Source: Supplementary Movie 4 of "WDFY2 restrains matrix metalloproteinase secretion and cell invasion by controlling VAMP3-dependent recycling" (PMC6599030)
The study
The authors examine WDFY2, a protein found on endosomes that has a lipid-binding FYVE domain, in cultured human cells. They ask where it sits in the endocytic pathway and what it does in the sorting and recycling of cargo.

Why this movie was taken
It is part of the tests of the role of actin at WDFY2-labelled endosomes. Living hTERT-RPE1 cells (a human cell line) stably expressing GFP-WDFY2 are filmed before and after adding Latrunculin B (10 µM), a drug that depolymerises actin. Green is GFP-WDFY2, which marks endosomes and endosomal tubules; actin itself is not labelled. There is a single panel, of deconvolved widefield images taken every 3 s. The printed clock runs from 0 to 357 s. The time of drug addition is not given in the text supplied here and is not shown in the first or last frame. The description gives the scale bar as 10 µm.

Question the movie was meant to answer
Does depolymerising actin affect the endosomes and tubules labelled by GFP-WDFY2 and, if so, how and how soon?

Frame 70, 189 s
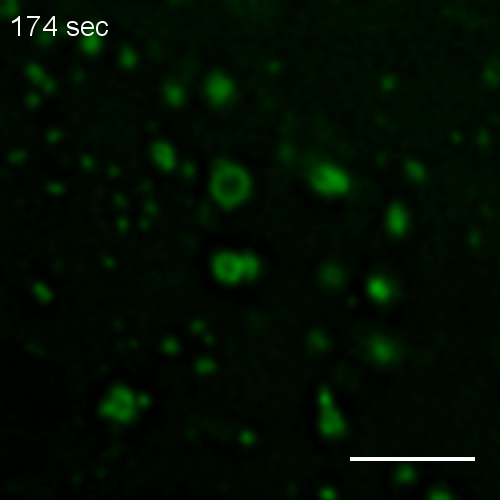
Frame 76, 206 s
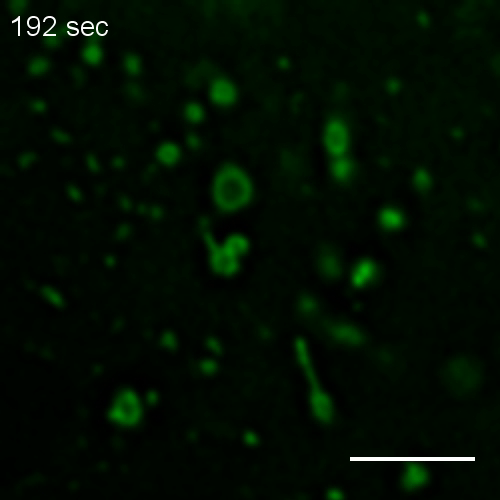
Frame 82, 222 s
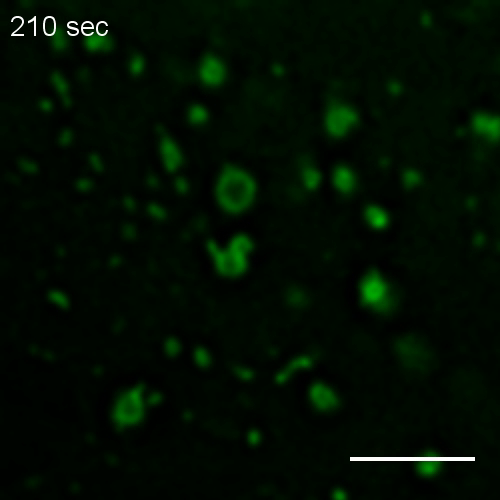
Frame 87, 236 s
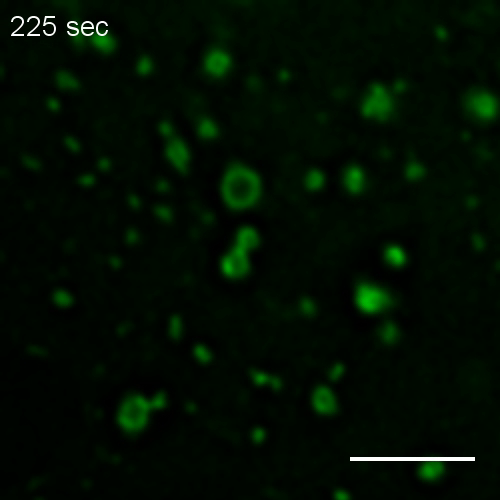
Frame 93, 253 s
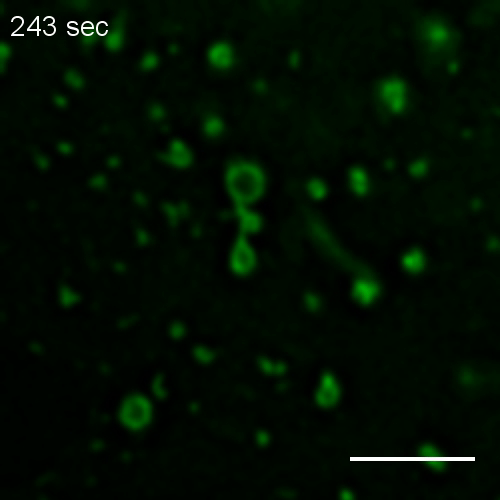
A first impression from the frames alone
The longest attached WDFY2 tubules (about 5-8 µm reach) appear only after latrunculin, in separate episodes, and then break. Seen: one tubule reaches 5-6 µm from its body's centre at clock 189-192 s, another about 8 µm at 243 s, and a third nearly 6 µm at 279-294 s. Each later looks separated or fragmented. The clearest attached process before the drug reached about 3 µm. Established: branched actin on endosomes is thought to restrain tubules or help cut them. Inference: losing actin may raise the length a tubule reaches before it is cut, without removing cutting. Most endosomes stay compact, so the effect would be probabilistic. Caveats: one cell, a 57 s baseline, a faint 4-5 µm pre-drug streak with no visible parent, and an uncounted pause at drug addition.

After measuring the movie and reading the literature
Longer endosome tubes after actin loss; scale doubtful
After a drug dismantled actin, three endosomes in one filmed cell put out long tubes and two were seen to break off, as the paper itself reports, but the movie's scale bar seems about three times too large, so the tubes are probably 2-3 µm and not 5-8 µm.

Tests this claim needs but cannot get here: a vehicle control, an actin probe, a second treated cell, and equal windows before and after. The test I could add, of the scale, came out against the stated lengths.

Endosomes sort cargo through membrane tubes, and branched actin at the base is thought to steady them and help cut them. The first reader saw three long tubes, all after actin was depolymerised, and suggested that tubes can grow longer before they are cut.

The tubes are there on 3 bodies, among about 23 per frame after the drug. One extends and comes off as a curved rod. One on the lower ringed endosome beads and separates. The third is blurred and shortens to about its starting length within two frames, with no fragment seen. So breaking is seen in 2 of 3.

The lengths of 5-8 µm are doubtful. By the printed bar the smallest spots are 0.85 µm wide, against 0.23-0.36 µm in four other movies; the image lacks fine detail that the others have; and rings are 2.2-2.7 µm against about 0.8 µm in Movie 1. All point to a bar about three times too large. The reaches would then be about 1.8-3 µm, in keeping with the paper's figure, but overlapping untreated tubes.

The before/after contrast within the movie, which does not depend on the bar, is weak. At a constant rate the short baseline would hold no such episode about 60% of the time. No long thin tube was recognised in about the first 115 s of displayed time after the drug. A faint streak before it has no visible parent. The field jumps at the splice, though two tubes are in focus on visible parents. An untreated tube in Movie 5 also lengthens and breaks up.

The paper makes the point itself: tubes 'hyper-tubulate' and 'pinched off as large fragments', citing this movie, with mean length rising from 0.74 to 1.1 µm, and CK666 acting alike (Supplementary Fig. 2). A reviewer found it not obvious in the movie before the numbers were added. A review gives the general mechanism: motors keep pulling when branched actin is impaired.

Seen: three long tubes, two separations, one cell. Untested: cause and cutting length. I take actin loss as the likely cause of the general elongation (about 75%) on the paper's data, and add no new biology.

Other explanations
1. Rare long tubules and short baseline: not excluded by this movie (probability 0.60 of none before). About 15% as the whole cause, given the paper's multi-experiment data. For: an untreated tubule in Movie 5 reaches about two ring diameters (by eye) and breaks up.
2. Medium addition, light or time on the stage: about 10%; no vehicle-treated length data in the paper's plots. CK666 argues for actin but shares the addition step.
3. Focus or field change at the splice: about 5%. Field jump and brightness step are real; A and C are in focus and grow on a visible parent; B is blurred.
4. Projection of neighbours: under 5% for A and C, about 15% for B.
5. For the scale: the bar is right and the endosomes and blur are really about 3 times larger here, about 15%. Against: three separate measures agree, and Supplementary Fig. 2e shows treated rings of about 1 µm by its bars (by eye).
6. More motor pulling or membrane supply and not slower cutting: not separable here.

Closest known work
Nearest: PMC6599030 (source, opened): same movie, same effect, same claim of elongation and pinching off, with mean lengths. Left as new biology: nothing established; only individual-episode timing and the apparent scale-bar error are added.
PMC8047104 (review, opened): tubulation in perturbed conditions exaggerates a normal process, since motors keep pulling when branched actin is impaired. Same idea, not WDFY2.
PMC3380866 (opened): latrunculin A or Arp2/3 loss gives enlarged endosomes with elongated WASH domains, earlier attributed to tubulation. Different marker, cells and outcome.
PMC9274145 (opened, passages): actin and coronin at the bud neck organise fission; excess actin spread stalls it. Different perturbation.
PMC5412567, PMC5179261 (abstracts only, not opened): spastin loss elongates tubules or blocks fission. PMC2803077: not in the open collection.

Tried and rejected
Automatic detection over all bodies was rejected as a before/after test because it scores touching bodies as long; the three named bodies were followed at four thresholds instead. Threshold 45 loses dim shafts; 15 joins neighbours. My first version accepted the printed bar as correct; the width, spectrum and ring tests came out against it. Untreated length measurement partly failed: a check stopped at Movie 5 (no bar found), and the longest objects in Movies 2, 3 and 11 may be merged. Tests that cannot be run: vehicle control, actin probe, washout, a second treated cell, length at separation in equal windows, and the true pause at drug addition.

